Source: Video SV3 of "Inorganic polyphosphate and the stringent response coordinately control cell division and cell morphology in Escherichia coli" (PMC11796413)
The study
The authors delete genes needed to make two molecules usually studied in stress responses, polyphosphate (made by Ppk) and the alarmone (p)ppGpp (made by RelA and SpoT), and examine growth, shape and division of the mutant cells by live imaging and electron microscopy.

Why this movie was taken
It shows the ppk relA spoT triple mutant (strain MJG2405), which can make neither molecule, on an agarose pad of MOPS minimal medium at 37°C. Cells were pre-grown in rich LB medium. Companion movies show wild type and a ppk relA double mutant on the same medium. Green is GFP-FtsZ, a reporter for the division protein FtsZ, which can assemble into a Z-ring; it is induced with IPTG. Grey is the transmitted-light image, overlaid with the green. Single panel, 33 frames; the printed clock runs from 00:00 to 02:40, read as hours:minutes, so about 5 min per frame. Scale bar 5 µm.

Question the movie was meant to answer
What happens to the growth, size and shape of these mutant cells over time on minimal medium, and where is the FtsZ signal?

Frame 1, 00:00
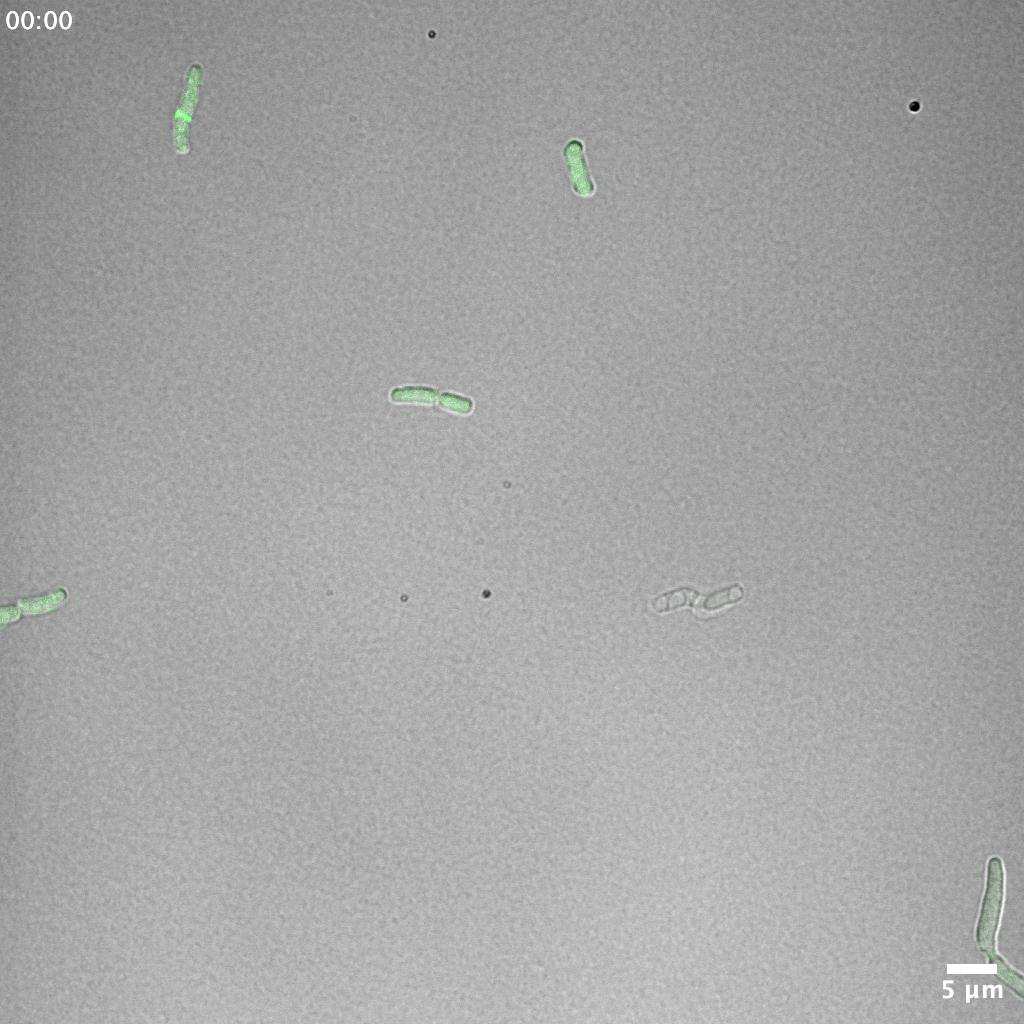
These *E. coli* are rods that lengthen by inserting new wall along their sides and divide when FtsZ polymerises into a ring at midcell, where it recruits and guides the enzymes that build the septum. When rich medium gives way to minimal medium, a normal cell must start making its own amino acids. In wild type, RelA and SpoT raise (p)ppGpp, which cuts ribosome synthesis and helps switch on biosynthetic operons; other work shows that cells lacking (p)ppGpp need many amino acids supplied. This triple mutant has no (p)ppGpp and no Ppk-made polyphosphate, so the movie tests whether it can still grow and divide after leaving LB.

For now the cells still carry the form they built in LB: mostly smooth rods, some rather long. One cell about 9 µm long has assembled a GFP-FtsZ band near midcell, so it could at least position a division site. The single shorter rod, a pair at the field's edge and the central pair hold diffuse GFP-FtsZ; the central pair meets at a deep constriction without a ring, probably daughters at or past the end of septation. Beside the scale bar, two long cells join at a narrow waist where GFP-FtsZ is slightly enriched, possibly a late ring. Another pair has only a trace of GFP and pale, compartmented contents, so it has probably already lysed or lost cytoplasm. One frame cannot show whether any cell is growing.

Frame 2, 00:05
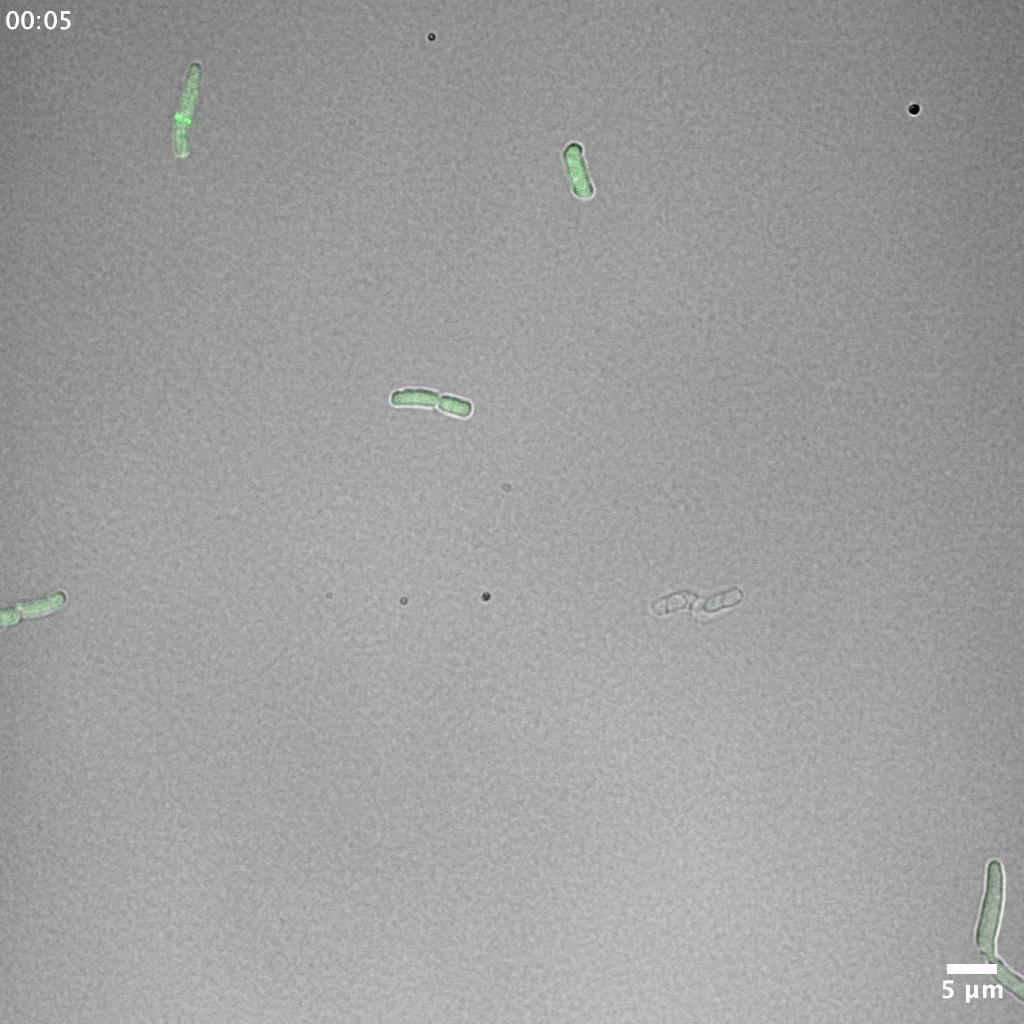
Most of these cells add no measurable length in the first five minutes. The central pair, the short rod and the visible part of the pair at the field's edge keep their outlines once the slight drift of the whole field is discounted. A cell doubling hourly would gain only about 6% in this time, so this interval is too short to show a growth defect.

The long cell keeps its GFP-FtsZ band at the same site. The band looks a little more compact, but there is no clear inward pinching, so the ring has been maintained without visible progress in septation. This cell may be slightly longer, though the difference is close to measurement error. FtsZ stays mostly diffuse in the other fluorescent cells, but the waist between the two long cells beside the scale bar keeps its slight enrichment, consistent with a late division site that still holds some FtsZ. The pale pair keeps only a trace of GFP and is unchanged in form, consistent with its being already dead.

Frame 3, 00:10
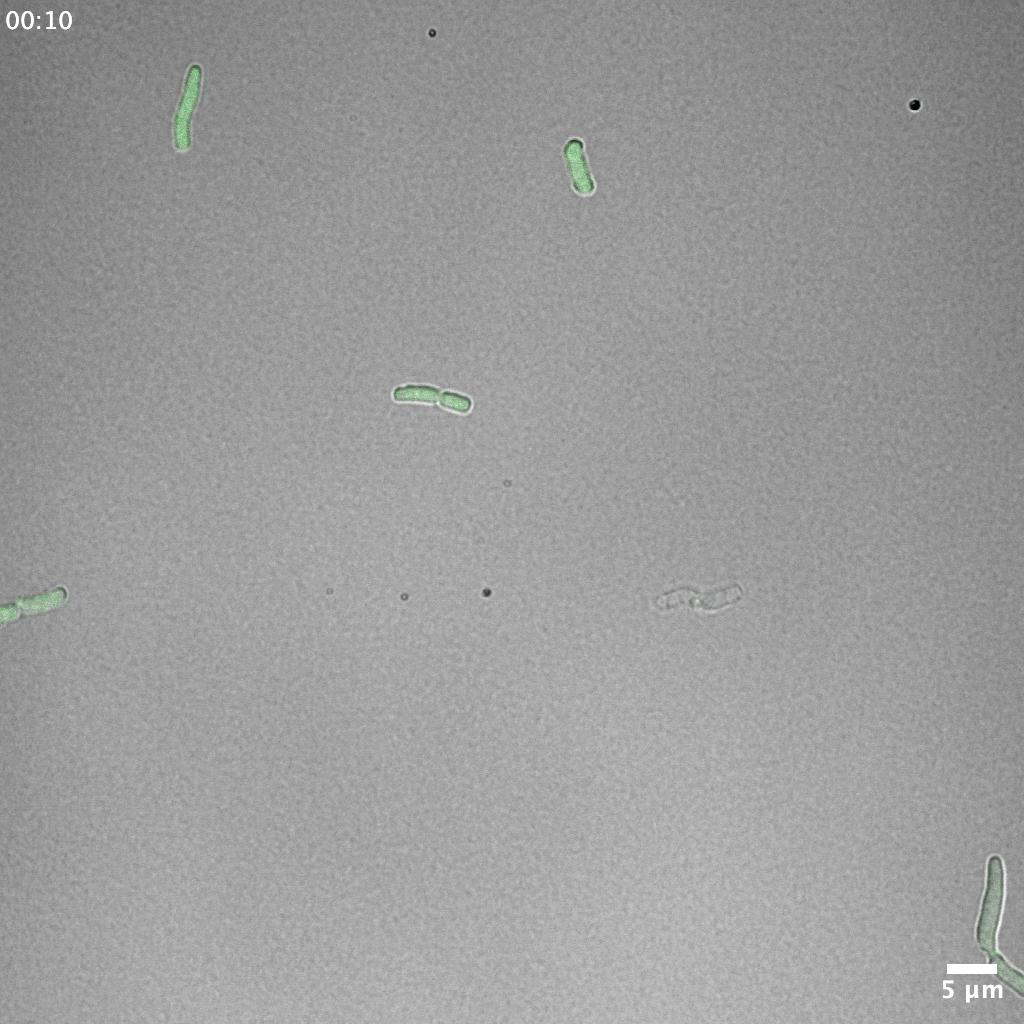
The long cell has lost its Z-ring without dividing. The GFP-FtsZ band is gone, the cytoplasm is more evenly and somewhat more brightly fluorescent, and the outline is smooth where the ring sat. A completed septum should have left a notch, so the FtsZ filaments have probably come apart and released their subunits into the cytoplasm. In other work, FtsZ subunits exchange within seconds as GTP is hydrolysed, so five minutes is ample for a ring to collapse once assembly is no longer favoured. Nutrient limitation or a fall in cell energy could tip that balance, but this frame cannot identify the cause. The cell's focus has also changed, which could hide part of a remaining band, although it is unlikely to spread so bright a one this evenly.

The cell now measures slightly shorter, weakening my earlier hint of elongation. The other fluorescent cells show no measurable growth. Not all of them have diffuse FtsZ: the waist of the pair beside the scale bar still holds a small GFP-FtsZ focus, so whatever removed the long cell's ring did not clear every division site. The pale pair's contents have faded further, consistent with dead cells.

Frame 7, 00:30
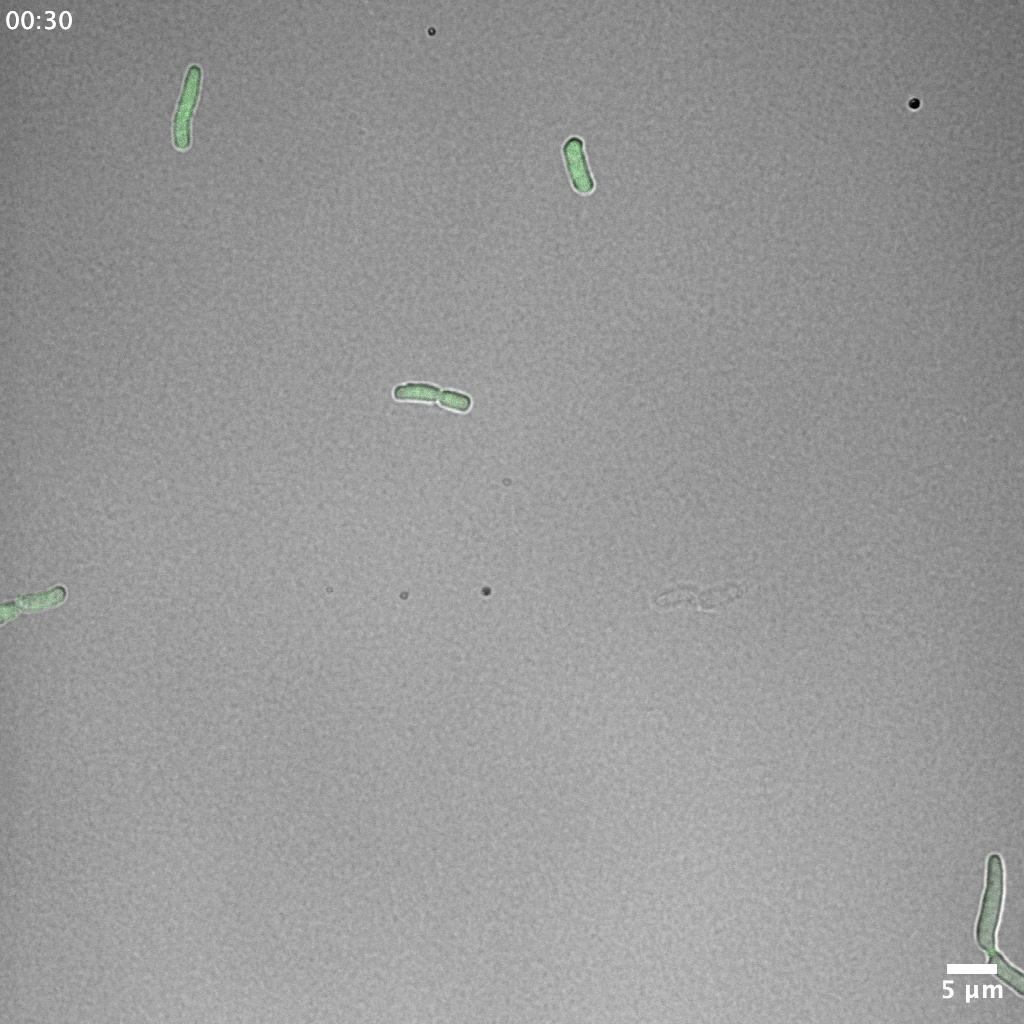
The intact cells remain stalled in elongation and division. Over these 20 minutes, a cell doubling hourly would lengthen by about a quarter, or roughly 2 µm for the long cell, yet that cell, the short rod and the central pair gain no length. In the companion movie, wild type on this medium is already lengthening and dividing within its first 20 to 30 minutes, so the stall is unlikely to be just the lag any cell would show. The cells also keep their GFP, so their envelopes are probably still holding large proteins in: this looks like arrest rather than lysis. Without (p)ppGpp, they probably cannot raise amino acid synthesis enough to support new protein and wall.

FtsZ has not abandoned division sites. The waist of the pair beside the scale bar now holds the brightest focus it has shown, about twice the level in the adjacent cell body, so subunits are still gathering there without visible pinching. The long cell has no sharp ring, but its GFP-FtsZ is slightly higher where the old ring sat; improving focus may contribute. The central pair stays joined at its constriction, while the pale pair fades towards an empty ghost, although focus may contribute.

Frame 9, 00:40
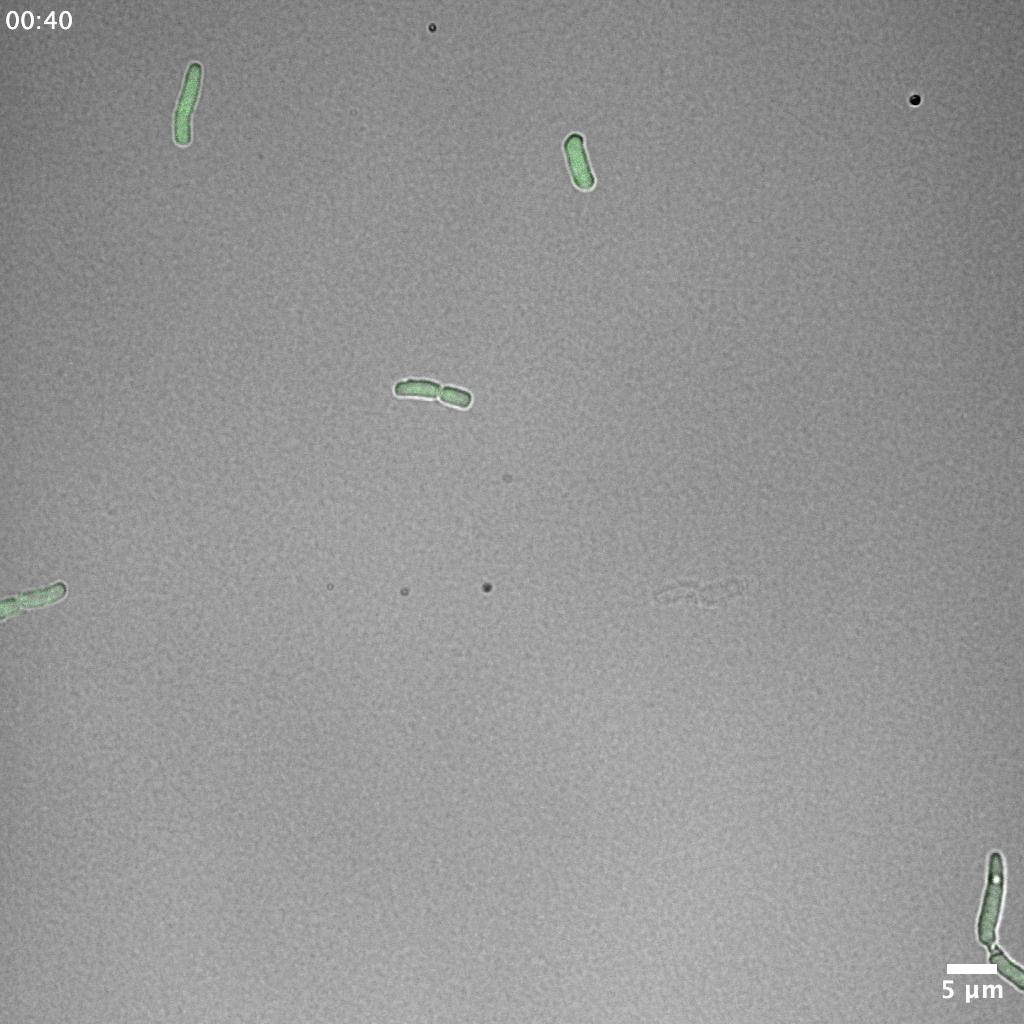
The pair beside the scale bar is the first intact-looking pair to change. Between 00:35 and 00:40 its junction loses the GFP-FtsZ focus and becomes a clearer, narrower gap between rounded ends. That could be late septation, since in other work FtsZ at the septum starts to fall about 15 minutes before daughters separate (PMC9426451), or cytoplasm drawing back from the junction. The daughters have not moved apart, so I would not call this a completed division.

Its upper cell also gains a sharp refractile spot near the far pole, without matching GFP-FtsZ, so this is not a new Z-ring. A local pocket between cytoplasm and envelope, or an inclusion, could produce it; a focus change might exaggerate it. The cell keeps its GFP, so it has not lysed, and the cytoplasm has turned darker and somewhat more fluorescent, as it would if it were losing water and growing denser.

The long cell, short rod and central pair still do not lengthen, extending the stall to 40 minutes. None has a sharp ring, though the long cell keeps a weak GFP-FtsZ excess at its old ring site.

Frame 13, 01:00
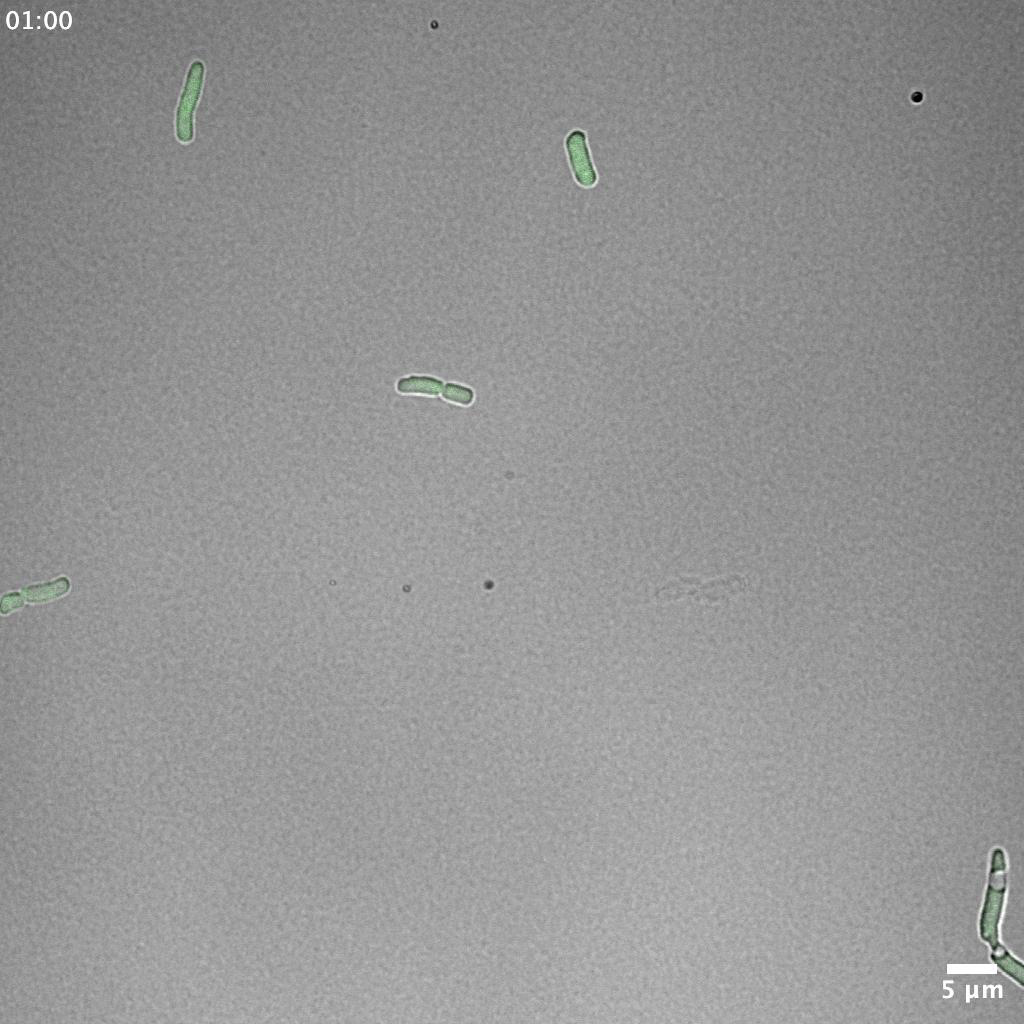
The upper cell of the pair beside the scale bar is losing its continuous cytoplasm while its outer outline holds. The refractile spot has widened steadily since 00:40 into a pale, GFP-free zone across the whole cell width, separating a small cap of cytoplasm at the pole from the main body. This steady growth weakens my focus explanation. Probably the inner membrane is pulling away from the wall, enlarging the periplasm as in plasmolysis, though a large inclusion is possible. The main body's GFP is about half again as bright as at 00:10, while the other cells have dimmed, which fits a cytoplasm concentrating as it loses water. Osmotic plasmolysis usually follows a shift within minutes and would affect neighbours too; a late, local gap suggests damage in this cell. A similar smaller pocket now sits at the junction, favouring cytoplasmic retreat there over late septation.

The long cell, short rod and central pair still do not lengthen. Hourly doubling would have doubled their mass by now, and the companion wild type has clearly grown and divided by this time. Yet FtsZ is gathering: the central pair now shows a GFP-FtsZ focus at its constriction, and the long cell's weak midcell excess persists. FtsZ can probably still find and bind a division site in cells that cannot grow.

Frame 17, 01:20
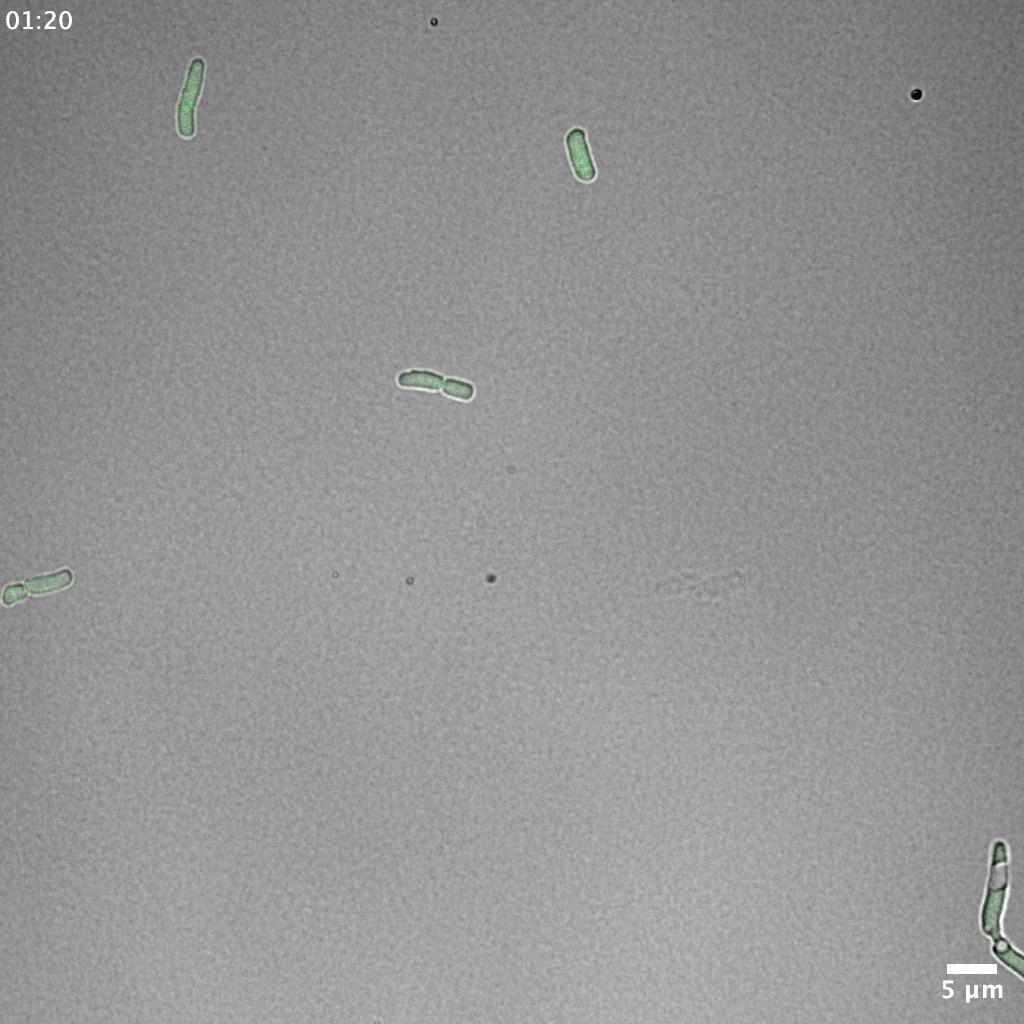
The damaged upper cell beside the scale bar keeps losing cytoplasmic space inside a fixed outline. Its GFP-free zone has lengthened from about 1.8 to 2.5 µm, while the cell's total length and its polar cap barely change. The main cytoplasmic body therefore gives up the space, its face retreating toward the junction. The gap is now nearly as pale as the surrounding pad, which fits watery, periplasm-like fluid better than a dense inclusion. Water and small solutes probably leave the cytoplasm as the inner membrane pulls back, while the wall holds the shape. GFP stays in both remnants, so gross lysis has not occurred. The junctional pocket is also rounder and slightly larger.

The other intact cells remain arrested at 80 minutes: none lengthens or separates from its partner. The long cell has in fact shortened slowly, from about 9.0 µm at 00:10 to 8.4 µm, perhaps through falling turgor. Meanwhile GFP-FtsZ keeps concentrating in a weak midcell band at the long cell's former ring site and at the central pair's constriction, even as the total signal fades. Neither site pinches further, so assembly is not leading to visible septation. More of the edge pair's small daughter is visible only because the field drifted. Clear gaps like the damaged cell's have not appeared in these cells.

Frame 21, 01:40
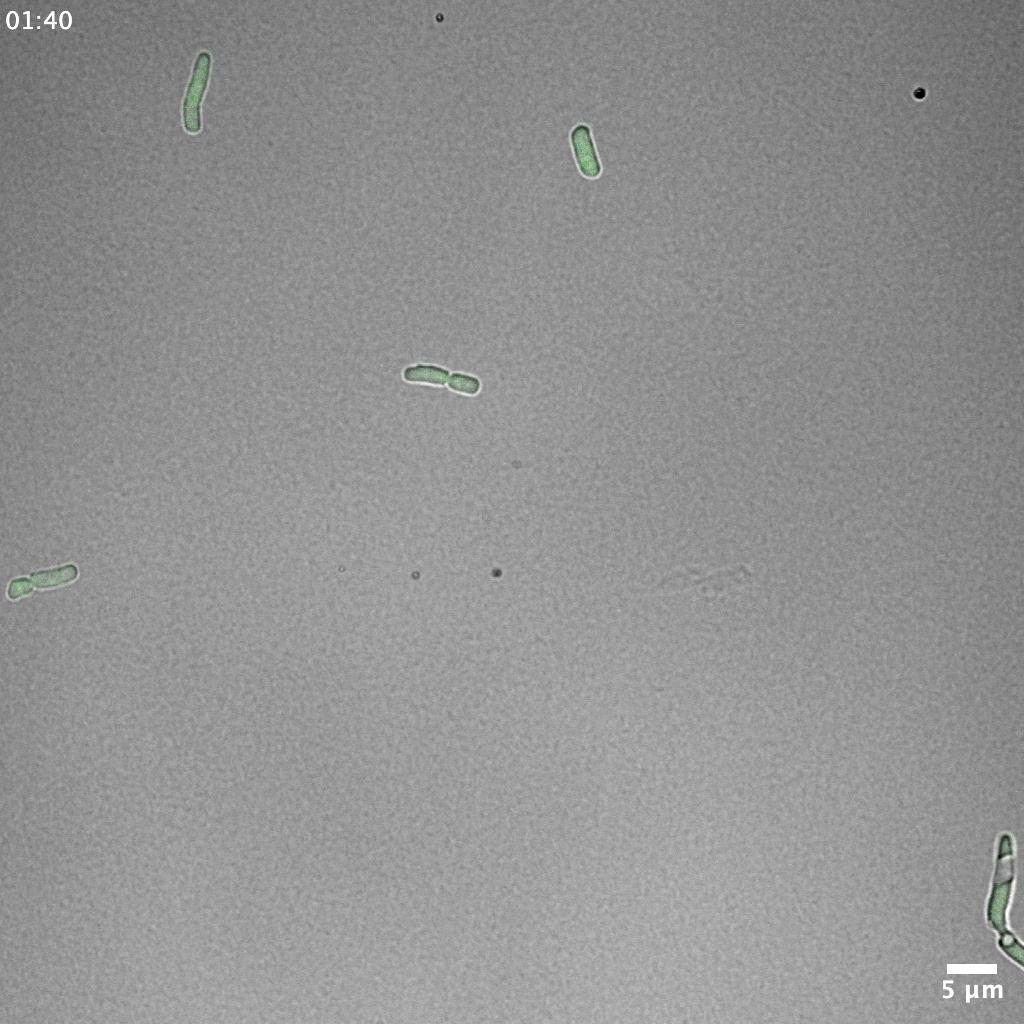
The damaged upper cell beside the scale bar has almost stopped losing cytoplasmic space. Its GFP-free gap widened by about 0.7 µm in the previous 20 minutes, but now grows by 0.2 to 0.3 µm, which is near measurement error. The polar cap, main body and outer outline hold their sizes, and the junctional pocket persists with little change. Water loss from the cytoplasm may be nearing a balance, as the remaining proteins and solutes become concentrated enough to resist further shrinkage. Both remnants keep GFP-FtsZ, so the cell has still not lysed, although retained protein does not show that it is metabolically active or could recover.

The long cell, short rod and central pair remain arrested at 100 minutes, with no lengthening or separation. FtsZ is not idle, however. The long cell keeps a weak midcell band and the central pair a focus at its junction, each over one and a half times as bright as the neighbouring cytoplasm, and the short rod now holds a broader GFP-FtsZ patch away from midcell. Growth has stopped without stopping FtsZ from collecting locally. A faint round pale area may be forming near one pole of the edge pair's larger daughter, so internal clearing may not stay confined to the pair beside the scale bar.

